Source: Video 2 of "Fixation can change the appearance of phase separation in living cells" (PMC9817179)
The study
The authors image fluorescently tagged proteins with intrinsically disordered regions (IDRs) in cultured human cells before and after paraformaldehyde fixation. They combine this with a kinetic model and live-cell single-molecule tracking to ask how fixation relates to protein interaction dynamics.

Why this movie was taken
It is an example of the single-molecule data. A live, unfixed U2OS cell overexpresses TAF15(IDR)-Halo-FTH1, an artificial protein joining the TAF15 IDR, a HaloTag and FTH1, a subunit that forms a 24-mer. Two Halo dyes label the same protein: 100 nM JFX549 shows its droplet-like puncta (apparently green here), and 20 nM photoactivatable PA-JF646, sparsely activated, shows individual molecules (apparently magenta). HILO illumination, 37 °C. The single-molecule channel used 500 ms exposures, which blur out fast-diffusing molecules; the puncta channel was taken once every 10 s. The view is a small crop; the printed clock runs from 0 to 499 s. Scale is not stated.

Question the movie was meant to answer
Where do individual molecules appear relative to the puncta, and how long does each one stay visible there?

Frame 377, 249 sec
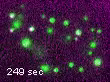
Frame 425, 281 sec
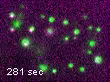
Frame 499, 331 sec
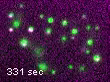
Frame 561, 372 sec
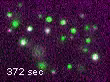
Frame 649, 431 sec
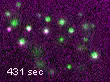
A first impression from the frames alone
Slowed copies outlast much of the JFX549 signal of the condensate holding them. Seen: this body shows almost only JFX549 early on. It gains PA-JF646 near 227 s, and by about 313 s and through 499 s it is dominated by PA-JF646 while its JFX549 is weak. The label sits at about the same place for roughly 270 s and steps up near 313-320 s. Established: both dyes mark the same protein, so bleaching or activation can change their ratio without any change in composition. Inference: a few 24-mers may be held so tightly, or immobilised on something, that they remain while more mobile protein leaves. A multiply labelled particle parked beside the body, or JFX549 bleaching with continued PA-JF646 activation, are the main alternatives. Comparably sized upper-middle bodies keep their JFX549, so uniform bleaching alone is a poor explanation.

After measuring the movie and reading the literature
One droplet's two dyes change at different rates
One small droplet of 16 turns from green to magenta because single-molecule dye lights up in it while its bulk dye fades, but three other droplets fade as much without gaining magenta, so the movie does not show slow protein copies outlasting the rest.

The tests that would decide whether slow copies remain while others leave cannot be run: the movie is a compressed colour merge without resolved tracks, raw intensities, depth or a dye swap. What follows separates what is seen from what is inferred.

Seen: one small droplet of sixteen measured changes colour. It has no detectable single-molecule dye until about 212-222 s, rises through several levels by 241 s, rises again at about 304 s, and stays high to 499 s. Its bulk dye falls to roughly 0.4-0.55 after separating the bright neighbour and modelling the video coding. The magenta sits where other droplets' magenta sits relative to green.

The green loss is unusual but not unique. In a matched aperture, three of fifteen other droplets fade as much or more (0.21, 0.28, 0.38 against 0.41), and nine of fifteen keep at least 0.81. Over the fast part of the fall, only one of fifteen matches it. Droplets that are almost never clipped keep their green, so uniform bleaching is not enough and the first reader was right on that point. My first explanation, display saturation, does not rescue it.

The link to retained copies is what fails. None of the three equally faded droplets gained appreciable magenta, and another droplet gained more magenta than the target yet kept its green. Magenta gain and green loss are unrelated across sixteen droplets (p=0.51), though that test is weak. Several upward steps mean several labels, so persistence of the signal is not persistence of a molecule: fresh activation or arrival can replace bleached dyes.

Why the green fades unevenly is untested. The field moves laterally from about 240 s and total green falls, which suits a change of height in a thin light sheet plus bleaching. Yet the target's outline narrows and does not blur, so real shrinkage is possible. I also suspected a shared illumination change because seven of sixteen droplets gained magenta within 70 s, but a shift test gives p=0.11, so this is not shown.

The source paper already reports long residence for this fusion, 64 s after bleaching correction against 10 s without FTH1, with no dye-ratio trace in Fig. 6. Long hub residence and confined molecules in reconstituted FUS condensates are known. The only other movie is a different one-colour construct, so repetition is untestable.

I judge this most likely a coincidence of label activation and uneven fading in one droplet. A retained core is not excluded, but nothing here favours it.

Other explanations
1. Slow or immobile copies retained while mobile protein leaves (first reader). For: magenta visible about 277 s; green down to about 0.4; the target's fast green drop is matched by only 1 of 15 others and comes close to the magenta gain. Against: 3 of 15 fade as much without magenta gain; mid gains magenta without fading; several upward steps mean new labels can sustain the signal; no molecule is tracked. About 7%, not excluded.
2. Real shrinkage or dissolution of this condensate with no special retained class, a few labels happening to be inside. For: green width narrows in focus, uneven fading between bodies. Against: bleaching against a fixed display black level also narrows an outline, and bigleft narrows too. About 15%.
3. Multiply labelled particle beside or over the body. Against: offset equals that of other puncta; it drifts left with nearest neighbours. An affine motion test left 1-2 px residual, but the other puncta were equally poorly fitted (rms 1-2.7 px), so it is uninformative. About 6%.
4. Pure codec colour. Rejected as sole cause: magenta amplitude survives coding simulation, 0-9 before 220 s and 165-300 after 240 s. About 2%.

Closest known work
Nearest: PMC9817179 (source, opened): same construct and movie; long in-punctum residence is its result; does not compare the dyes over time in a punctum.
PMC13343610 (opened, passages): slow SPT, 500 ms exposures; EWS::FLI1 stays in hubs about 86 s, 117 s with triptolide; treats blinking and bleaching as confounds. Different protein, no dye residue.
PMC12047979 (opened, passages): reconstituted FUS condensates hold confined and immobile molecules in nanodomains, with resolved tracks in vitro.
PMC10427612: seen in the listing only, not opened.
Left as new: only the description of one body's dye ratio; no new mechanism is shown.

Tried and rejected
My own earlier claims, withdrawn: display clipping as the reason other bodies keep green (unclipped mid2, r1 and mid keep it too); synchronised magenta steps as evidence of a shared event (p=0.11); unmatched-aperture ratios.
Others: particle parked beside the body (offset equals registration); codec-only colour; simple defocus of the target (widths do not grow); affine co-motion test (uninformative); magenta gain against green loss (rho 0.18, p=0.51, n=16).
Pitfalls: before 220 s simple magenta fits gave spurious narrow spots (sigma 0.8-0.9, amplitude 43-63) from chroma blocks, not counted as molecules. An unseparated green fit of the target before 390 s captures the big neighbour (sigma 2.6-3.1), so only the separated fit is used. The step finder does detect known losses (um1 at 63 s, bot1 at 37 s).

